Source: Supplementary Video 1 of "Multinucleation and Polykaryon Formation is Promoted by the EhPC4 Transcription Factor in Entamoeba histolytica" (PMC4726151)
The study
The authors overexpress Myc-tagged EhPC4, or another protein, EhNUDC, in trophozoites of this human intestinal parasite (strain HM1:IMSS) and examine growth, DNA content, nuclei number, gene expression and cell division.

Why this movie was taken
It is the control for the live imaging of division. The trophozoites carry the empty plasmid pKT-3M (kept by G418 selection), with no overexpressed protein. A label in the opening frame names them and says they are undergoing cytokinesis. They were synchronized by serum starvation, plated in chambers in TYI-S-33 medium with 10% adult bovine serum for 24 h at 37 °C, and filmed on a Zeiss Axiovert 200 M with a 40× objective. It is a single transmitted-light view; no fluorescent marker is described for it. Images were captured every 2 s; many frames in the file are repeats. No clock or scale bar is visible in the first and last frames, and the total real duration is not stated.

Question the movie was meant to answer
How do control trophozoites change shape and behave during division, and what is the outcome of each attempt?

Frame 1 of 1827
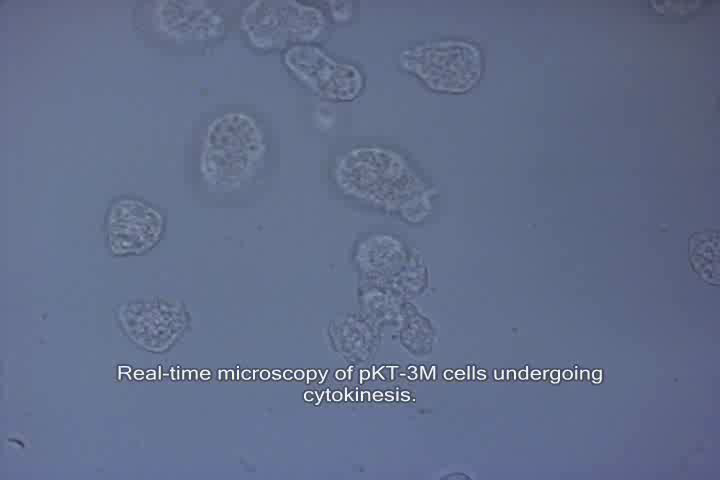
These are Entamoeba histolytica trophozoites, the motile, feeding stage of the gut parasite, crawling on the chamber floor. Each pairs a clear, actin-rich cortex, which pushes out blunt pseudopods, with a granular endoplasm full of vacuoles; here refractive differences alone make these regions visible, and nuclei cannot be counted reliably.

In other work, the nucleus divides inside an intact envelope, then actomyosin contraction narrows the cell's middle while the two halves crawl apart, stretching a cytoplasmic bridge until it breaks. Abscission is error-prone: the halves can merge again, leaving a multinucleate cell, and a neighbouring amoeba sometimes helps sever the bridge. These empty-plasmid cells show how often and by what route division succeeds without EhPC4 overexpression.

The population is not in step at this moment, despite the earlier serum starvation. Most cells are single, rounded or pear-shaped, and one carries a clear protrusion at one end, either a pseudopod or a trailing uroid. An elongated cell near the upper group has a distinct waist between two granular lobes, so it is probably furrowing, and a broad oval cell below it is slightly indented. A still image cannot separate a furrow from a crawling bend or two touching cells, especially in the crowded cluster. No thin bridge is clear yet.

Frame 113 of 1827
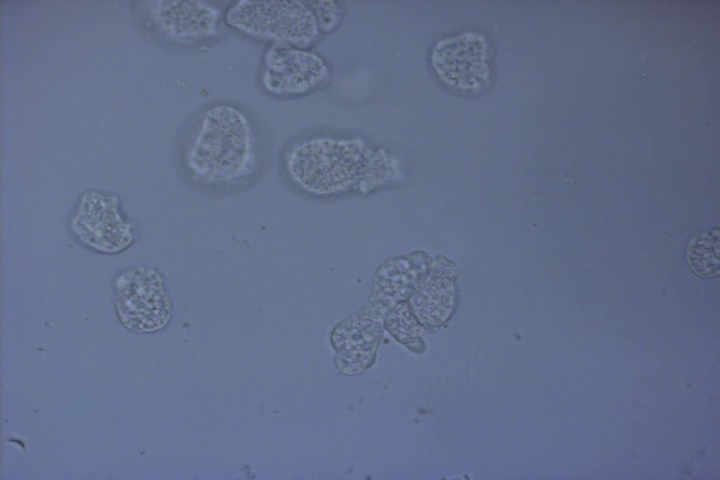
The trophozoites are mostly crawling and remodelling their cortex, and no cell has completed a division. The waisted cell near the upper group, which I called probably furrowing, lost its waist early and became one smooth oval, then a compact wedge. That waist was therefore a passing bend or a furrow that relaxed, and the indented oval cell likewise shows no deepening cleft.

The large central cell advances away from its clear, ruffled appendage, so this is probably a uroid: in other work, actomyosin contraction at the rear gathers folded membrane there while pushing endoplasm forward.

The cluster is now the best place to look for division. Its cells slide past one another, and the lowest extends a rounded lobe, leaving a shallow constriction. A granular neck also seems to join this cell to the upper mass. Either could be a furrow or bridge, but a pseudopod or tight contact between separate cells would look the same.

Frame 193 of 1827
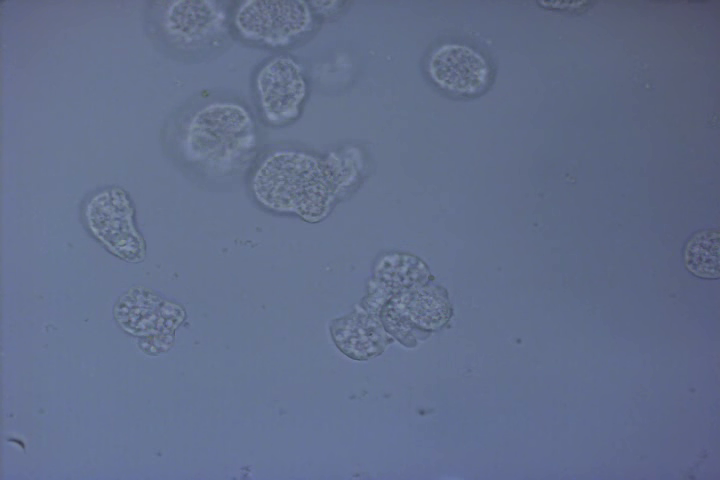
The trophozoites are still mainly crawling, and the central cell shows how it steers. Cytoplasm bulges into a side pseudopod, then a second lobe forms and briefly forks the cell; the side lobe shrinks as the other broadens into the new front. Rival fronts probably form where the cortex weakens and pressurised endoplasm pushes in, until one wins. The ruffled appendage stays at the rear throughout, strengthening the uroid reading, and the fork was not a furrow.

In the cluster, the lowest cell reabsorbs its rounded lobe, so that shallow constriction was a pseudopod. The granular neck to the upper mass persists and now looks narrower between two rounded bodies, making this pair the best division candidate. Neighbours pressed against the neck still obscure whether cytoplasm is continuous, and no separation is visible.

The lower-left cell extends and withdraws protrusions in different directions, then pinches out a small granular lobe. Its small size and recent appearance favour a pseudopod over a daughter cell.

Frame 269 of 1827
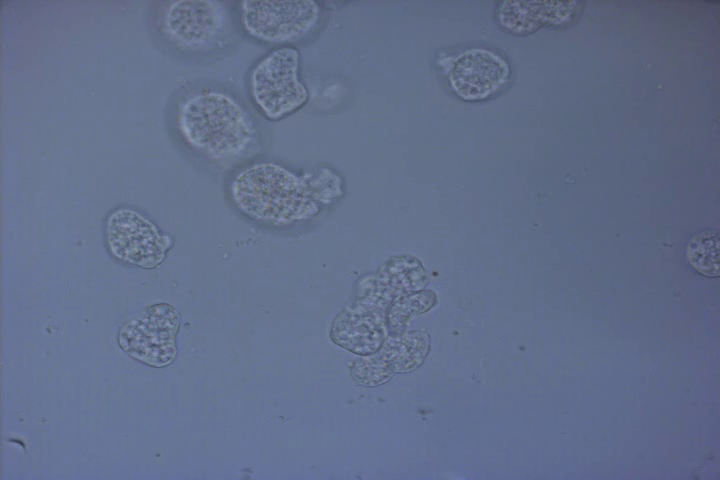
The trophozoites keep polarising and crawling, and none completes a division. The central cell resolves its fork: the side lobe is absorbed and the granular body lengthens and advances, with the clear, ruffled uroid trailing on a narrower neck. That neck lies between endoplasm and folded cortex, not two granular bodies, so it does not suggest a cytokinetic bridge. The upper-right cell breaks its rounded symmetry, elongates, then moves away from a new clear tuft, probably a young uroid.

Clefts prove reversible: the broad cell above the central one becomes kidney-shaped, then rounds up, and the lower-left cell reabsorbs its small lobe, confirming a pseudopod.

In the cluster, the granular neck has not stretched; its two coarsely vacuolated bodies now abut broadly, so division is no closer. Their right-hand neighbour is a different amoeba: its endoplasm is finely granular, it has crawled down from the top of the cluster, and it now pushes beneath the others. It becomes bilobed as it flows, so these lobes are probably a front and a rear. The smaller, compact cell uncovered behind it also keeps a sharp outline against the pair. A two-lobed profile entering at the top edge is a new candidate, either a furrowing cell or two touching cells.

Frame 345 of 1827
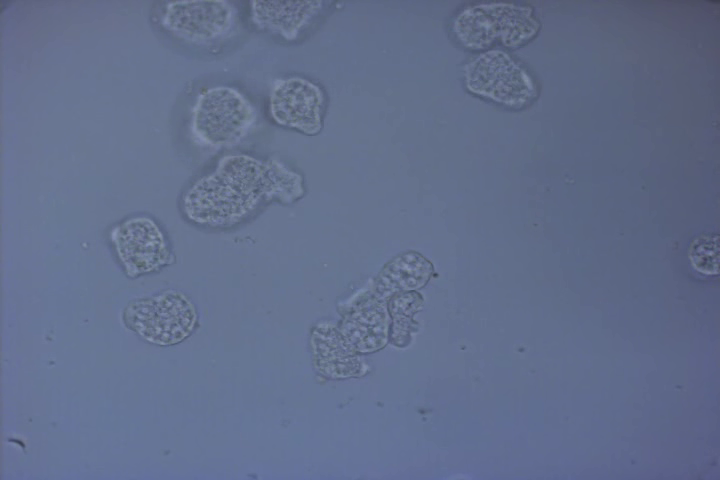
The trophozoites continue to crawl by flow into new fronts, and no cell has separated. The former wedge cell shows this most clearly: it pushes a narrow granular lobe from one end, briefly resembling a furrowed cell, then the waist widens and the body rounds up as cytoplasm presumably flows into the lobe. The central cell bends and redirects its front while dragging the same uroid, so its rear stays fixed as its leading edge turns.

The cluster is loosening into a chain. The finely granular amoeba, now its lowest member, slides outward along the middle body and regains a single outline between bilobed phases, so its waist was pseudopod flow. The small right-hand cell compacts inside its own closed outline. The uppermost body draws away from the middle one, and a granular neck with no boundary line across it is again apparent between them. These two share the same coarse vacuolated cytoplasm, which revives the division reading, although a tight contact would look similar.

The top-edge candidate loses its two-lobed outline, then comes into fuller view with a notch on one side. Such reversibility favours shape change, though a relaxing furrow remains possible. The upper-right cell now presses against it, but contact alone does not show assisted division.

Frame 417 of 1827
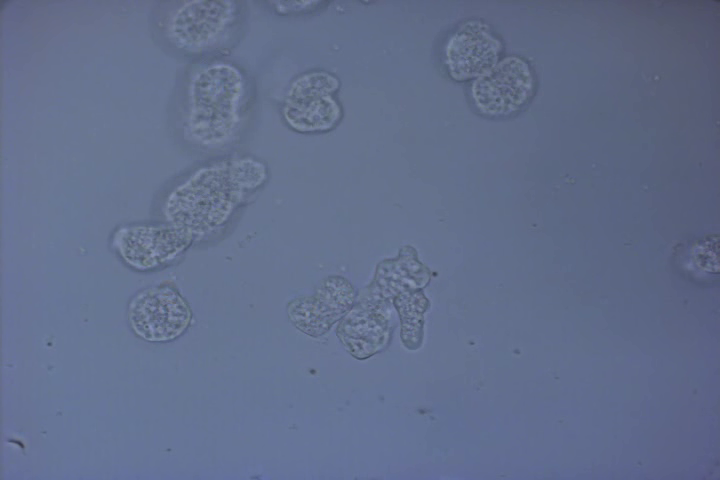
The trophozoites are polarising toward and colliding with one another, and no division is completed. The squarish cell tapers into a front toward the advancing central cell until their tips touch, then overlap. They approached separately, so their joined outline is contact, not cytokinesis; whether they sense each other is unknown. The upper-right pair similarly ends as two rounded bodies pressed together after the upper cell reabsorbs a small granular lobe.

The former wedge cell loses its earlier lobe, rounds up, then quickly gains a deep cleft on one side. That asymmetry favours a pseudopod bulging beside a fold, although early furrowing remains possible. The broad cell above the central one lengthens with a shallow waist, also undecided.

In the cluster, the finely granular cell swings outward and becomes bilobed once more. It has pinched and refilled several times while crawling round the group, so this is unlikely to be a furrow. A gap opens between the middle body and the small right-hand cell, exposing that cell's elongated shape and the sharp dark line where it meets the upper body. No such line crosses the granular neck joining the upper and middle bodies. The neck therefore looks more like shared cytoplasm than the neighbouring contacts do, although continuity is not proven.

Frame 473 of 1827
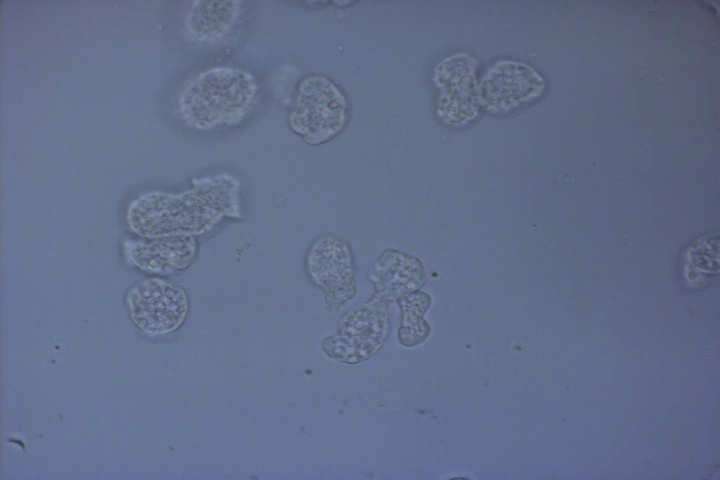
The trophozoites are mostly resolving contacts by crawling, while one narrow neck in the cluster becomes a stronger division candidate. The central cell escapes its collision by opening a new front beside its neighbour. A small lobe appears, then granular endoplasm streams in until the lobe becomes the main body, with the uroid, now ragged, still trailing. The neighbour stays a separate cell underneath.

The finely granular cell rounds up, presses along the flank of the neck between the upper and middle bodies, then leaves and elongates with a tapered, ruffled tail, probably a uroid. In other work, helper amoebae crawl through the bridge of a dividing cell and rupture it [PMC2659751]; this cell touches the neck but leaves it unbroken. The middle body then pushes its front away, and the neck looks thinner and longer, as expected of a bridge under traction; a uroid stuck to a neighbour remains possible. The small right-hand cell, now dumbbell-shaped, meets the upper body across a sharp dark line, as separate cells do.

The former wedge cell's cleft opens out, so it was a fold, and the broad cell loses its waist. The left cell of the upper-right pair gains one.

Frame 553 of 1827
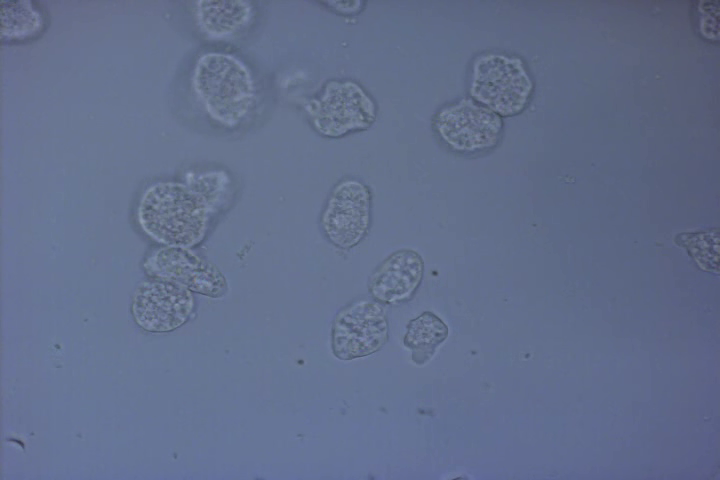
The cluster yields its first visible separation, but it is probably the end of a contact rather than a division. The small right-hand cell draws its contact with the upper body into a taper, then comes free and contracts into an irregular body that pushes out a clear lobe. A sharp dark line has marked its border with the upper body, and its cytoplasm is finer and denser than the pair's, so a neighbouring amoeba peeling off its adhesion fits better than abscission. Its small size alone would also suit a daughter cell.

The neck between the upper and middle bodies narrows and shortens, leaving two smooth ovals meeting almost at a point. Its material was probably drawn back into the bodies, so either a bridge is nearly closed or two cells are relaxing their contact. They have not visibly parted or merged.

Elsewhere, waists again prove transient. The cell that left the cluster briefly becomes bilobed, then regains one body with a small tail as endoplasm presumably fills its new front. The upper-right pair's waisted cell reabsorbs a lobe. The central cell's endoplasm rounds up ahead of its shrinking uroid, while the neighbour beneath withdraws one protrusion and extends the opposite way.

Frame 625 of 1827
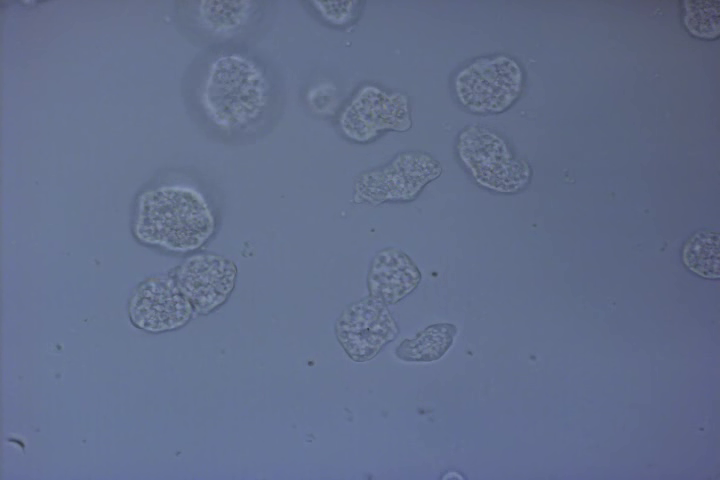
The trophozoites keep moving by rerouting endoplasm into new fronts, and the upper-right pair shows how ordinary crawling can imitate abscission. One partner pushes a lobe beneath the other, its granular body flows in behind, and the old contact narrows to a small tail that lets go, leaving a clear gap. These cells met earlier as separate amoebae, so this is the end of a contact, not a division. The small cell freed from the cluster crawls actively, reshaping from triangular to elongated.

In the cluster, the near-point junction between the upper and middle bodies does not give way; it fills again into a short granular neck. The middle body bulges into the junction first, then the upper body tapers toward it. Endoplasm flowing back into a slack bridge would do this, and so would two cells pressing together again, but a closing bridge that reopens is common enough in this amoeba: in other work, about one division in five was abandoned, with the bridge shortening and the halves fusing [PMC2659751]. These bodies have neither parted nor merged.

The central cell loses its visible uroid, either by reabsorption or because the rear lifts out of focus, as the neighbour beneath slides clear and rounds against the lower-left cell. The cell that left the cluster absorbs one front lobe, then advances behind another with its ragged tail trailing, so its waists again reflect pseudopod flow.

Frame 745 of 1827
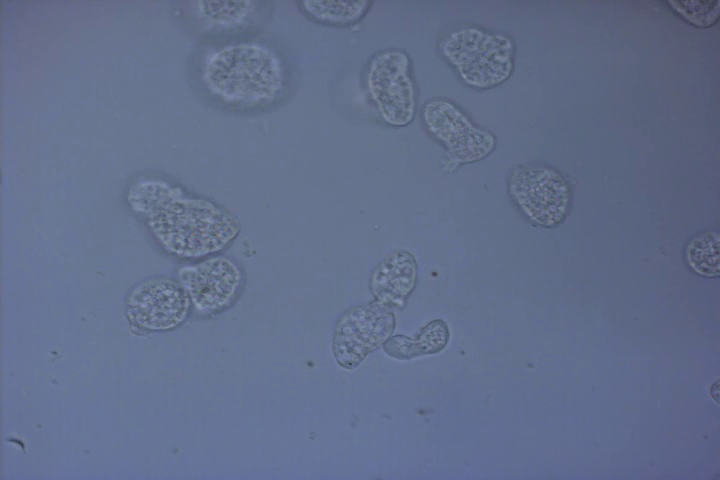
The trophozoites are still reshaping by cytoplasmic flow, and none clearly divides. The central cell rounds, develops an out-of-focus bulge at its upper end, then quickly elongates, leaving a granular lobe behind a waist while its opposite end tapers. The lobe is probably a rear appendage or a pseudopod, though unequal furrowing remains possible. For a while before this the cell shows no distinct rear, so it is probably setting up a new front-rear axis.

The broad cell above shows how far a false furrow can go: a deep one-sided cleft makes it kidney-shaped, then fills as the cell becomes oval again.

In the cluster, the upper and middle bodies remain linked by a short granular neck. The middle body spreads a thin, clear fold beside the neck and withdraws it, then a bright ruffle forms at the upper body's base. Loose cortex gathering at the junction would suit a uroid attached to a neighbour, or cortex bulging beside a narrow bridge. The small cell curls, becomes dumbbell-shaped and touches the middle body again without visibly merging.

The ragged-tailed cell nears its right-hand neighbour, which crawls away, then broadens sideways into another lobe as it turns.

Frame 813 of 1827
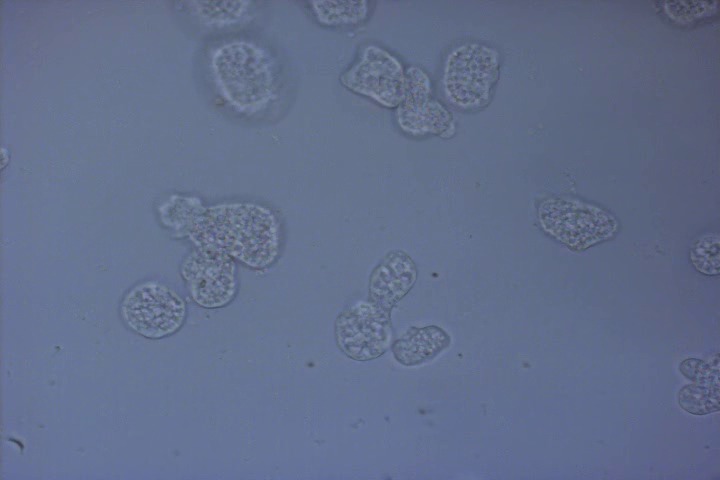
The trophozoites are still crawling rather than separating, and the central cell settles one doubtful case. Its lobe behind the waist turns into a clear, ruffled knob that trails as the front extends a narrow pseudopod, retracts it, pushes out another and fills it into a broad body. The lobe is therefore a uroid, not the smaller half of an unequal furrow. The cell beneath leaves its rounded lower-left neighbour and presses against this moving body.

In the cluster, the upper body loses its ragged tip, and the neck becomes a smooth, granular taper running into the middle body. This partly revives a cytoplasmic bridge and weakens the attached-uroid reading, but overlap could look the same. The neck is broader, so abscission is no closer. The small cell shortens and stays against the middle body without visibly merging.

The ragged-tailed cell runs into its upper neighbour and becomes bilobed as its front wedges alongside, while its tail persists. A clefted, multilobed profile entering at the right edge could be one furrowing cell or several touching cells.

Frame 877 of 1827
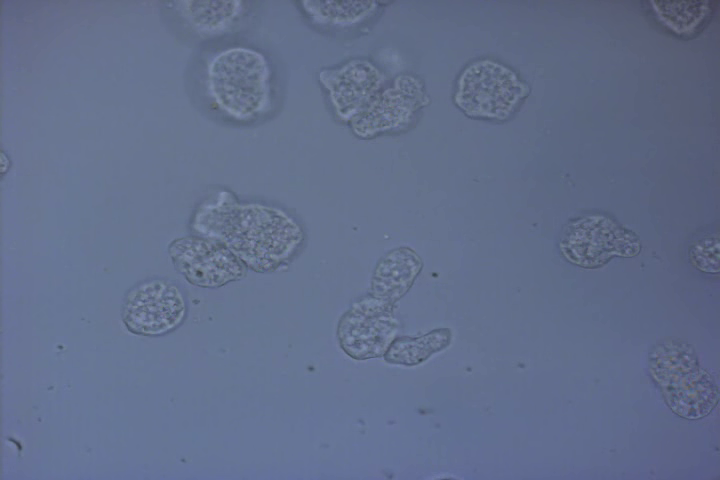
The trophozoites keep redirecting cytoplasm into new fronts, and none separates. The ragged-tailed cell becomes one oval, then divides its outline into two lobes again as it pushes a granular front under its neighbour, and finally straightens. Its cleft probably forms where the body squeezes past that neighbour. The neighbour swells out a clear, blunt pseudopod and withdraws it, as expected if cortex bulges ahead of the endoplasm. The solitary cell on the right rounds up, then rapidly fills a granular side lobe; its short history favours a pseudopod over a furrow.

The central cell stretches forward, then shortens as its uroid's narrow neck broadens into the body, probably by rear retraction.

The profile from the right edge turns out to be one cell: its lobes fill in to leave a single rounded outline, and only then does it stretch into two similar granular lobes with a broad waist. A waist that appears so fast in a rounded cell is more likely pseudopod flow than a furrow, although the even split keeps division possible.

In the cluster, the upper and middle bodies keep a granular junction without lasting stretch, so abscission is no closer. The small cell elongates, still touching the middle body.

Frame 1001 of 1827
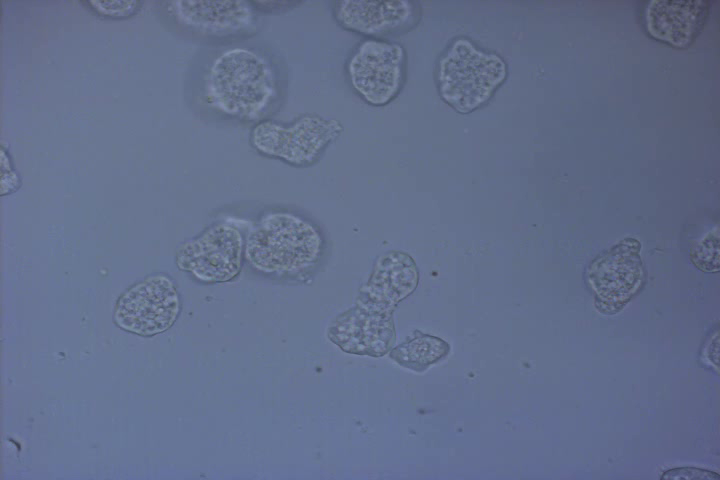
The trophozoites keep separating and turning by pseudopod flow, and none completes a division. The ragged-tailed cell slides out from under its neighbour, leaves a clear gap, then swings its front toward the broad cell above the central one. Its small tail trails throughout, so its polarity survived the collision, and its renewed waist lies behind a granular front lobe.

The right-edge candidate loses its two lobes early and becomes one oval, and shows another brief waist at the edge as it leaves the field. Its waists come and go as a crawling cell's would, which argues against a stable furrow. The solitary cell on the right splits into two lobes around a deep cleft, absorbs them, then pushes small knobs from both ends.

In the cluster, the junction between the upper and middle bodies widens rather than narrows, as vacuolated cytoplasm fills it from both sides. The middle body then spreads into a broad, angular front facing away from the upper body, exposing a thick granular neck. Pulling apart would fit furrowing, but at this point the neck has moved away from abscission. The small cell shortens, now touching the middle body only at its tip.

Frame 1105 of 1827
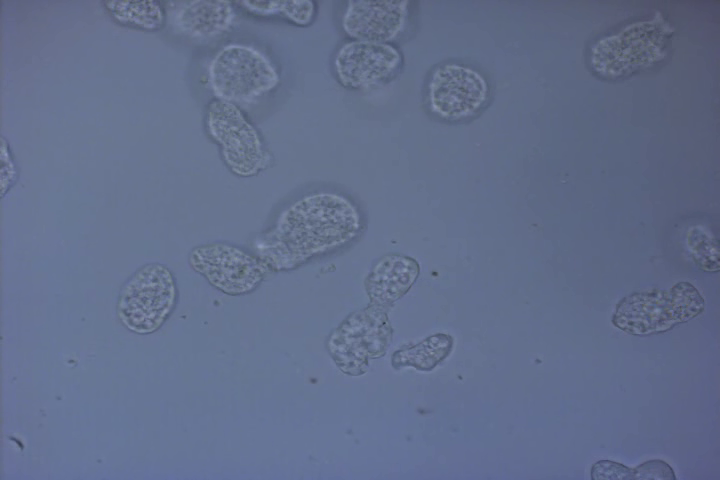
The trophozoites again show that pseudopod filling can mimic division, while the cluster pair remains the best candidate. The ragged-tailed cell pushes out a small granular lobe, which fills until it resembles two nearly equal daughters. The waist then vanishes, and the cell swings its front up to the broad cell above. Throughout, one tail persists, so these were a front and a rear.

In the cluster, the upper body lengthens, then rounds up, leaving a narrower neck to the middle body, which extends a lobe away from it. Traction may be drawing out a late bridge, though the neck is still granular and unbroken. The small cell crawls free of the middle body with no visible strand, so their renewed touch did not become fusion.

The central cell advances and stretches a clear, ruffled rear that stays against its neighbour, probably an adherent uroid. A deeply waisted profile entering at the bottom edge is a new candidate: furrow, pseudopod or touching cells.

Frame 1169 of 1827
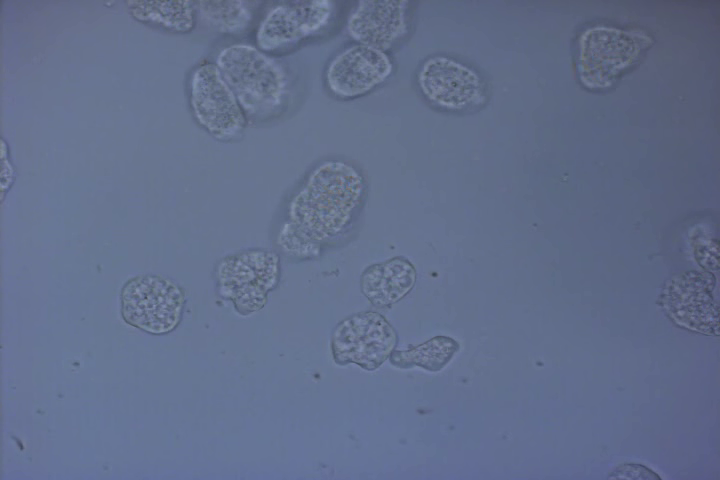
The cluster pair moves toward abscission as the neck loses its granules and turns pale, but the two bodies are still joined. The neck narrows between the upper and middle bodies, vacuolated endoplasm withdraws into each of them, and a short clear bridge is left across the gap, with a small dark granule fixed on one edge. Both bodies round up against it. Endoplasm squeezed out of a narrow stretch of cortex fits a late cytokinetic bridge; a clear uroid adhering to a neighbour would look similar, and this pair has narrowed and refilled before.

The small cell's tail touches the middle body again, without visible fusion. The central cell pulls its ruffled uroid off the neighbour, leaving a clear gap; that neighbour shortens and bulges small lobes. The ragged-tailed cell loses its waist and slides flank to flank with the broad cell. The bottom-edge candidate smooths into one outline as it leaves, favouring a transient waist over a furrow. A bilobed cell entering at the top remains undecided.

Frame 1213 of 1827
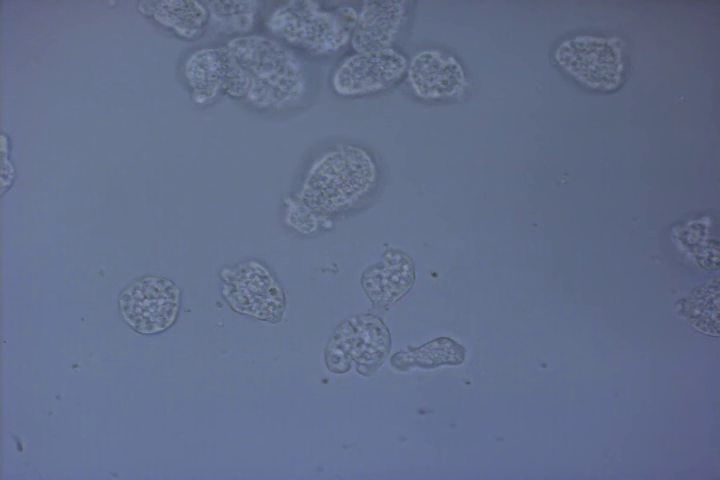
The cluster pair stays joined by a short, pale bridge that is now in plain view. The bridge is about a quarter as wide as the middle body, is free of vacuoles, and still carries the dark granule on one edge. The upper body pushes a rounded lobe away from its partner while its base draws into a taper, and the middle body bulges paired lobes on its far side. Opposed fronts like these would pull on a late cytokinetic bridge, and in other work the two halves of a dividing trophozoite crawl apart until the bridge is severed [PMC2659751]. Two adherent amoebae crawling apart could look the same, because cytoplasmic continuity is not shown. The small cell's tail stays close to the middle body, without visible fusion.

The central cell's endoplasm broadens forward, leaving its ruffled uroid as a distinct knob behind a narrow neck, consistent with rear cortical contraction. The neighbour beneath absorbs its side lobes into a tapered oval. In the flank-to-flank pair, the left cell gains a waist, then shortens and overlaps its partner, so their merged outline is contact. The top bilobed cell smooths into an elongated body, which argues against a stable furrow.

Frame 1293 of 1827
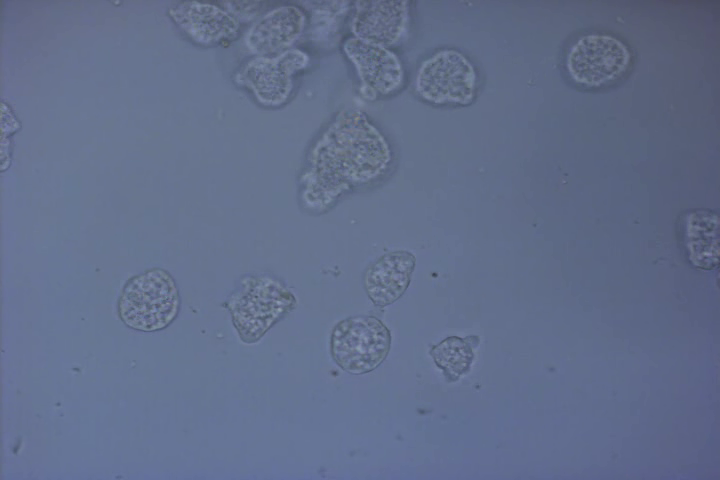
The bridge between the cluster pair thins but does not break. It narrows from about a quarter to about a fifth of the middle body's width, while its length hardly changes, so the cortex is probably constricting rather than simply being stretched. Pale cytoplasm still fills the gap without interruption. The middle body absorbs its paired lobes and becomes a smooth oval, then nearly round, while the upper body tapers toward the bridge like a lemon, as it would under tension. A loosening adhesion cannot be excluded. The small cell pulls its tail off the middle body and contracts into a compact, knobbed shape, leaving a wide gap without a visible strand.

The central cell tries successive fronts, extending a granular lobe sideways and then filling it into a broad body. Its rear knob merges widely with the endoplasm, then narrows again, so the uroid relaxes and re-forms without losing its place. In the flank-to-flank pair, the overlapped outline resolves into two cells; the lower one's waist becomes several lobes, favouring pseudopods over a furrow.

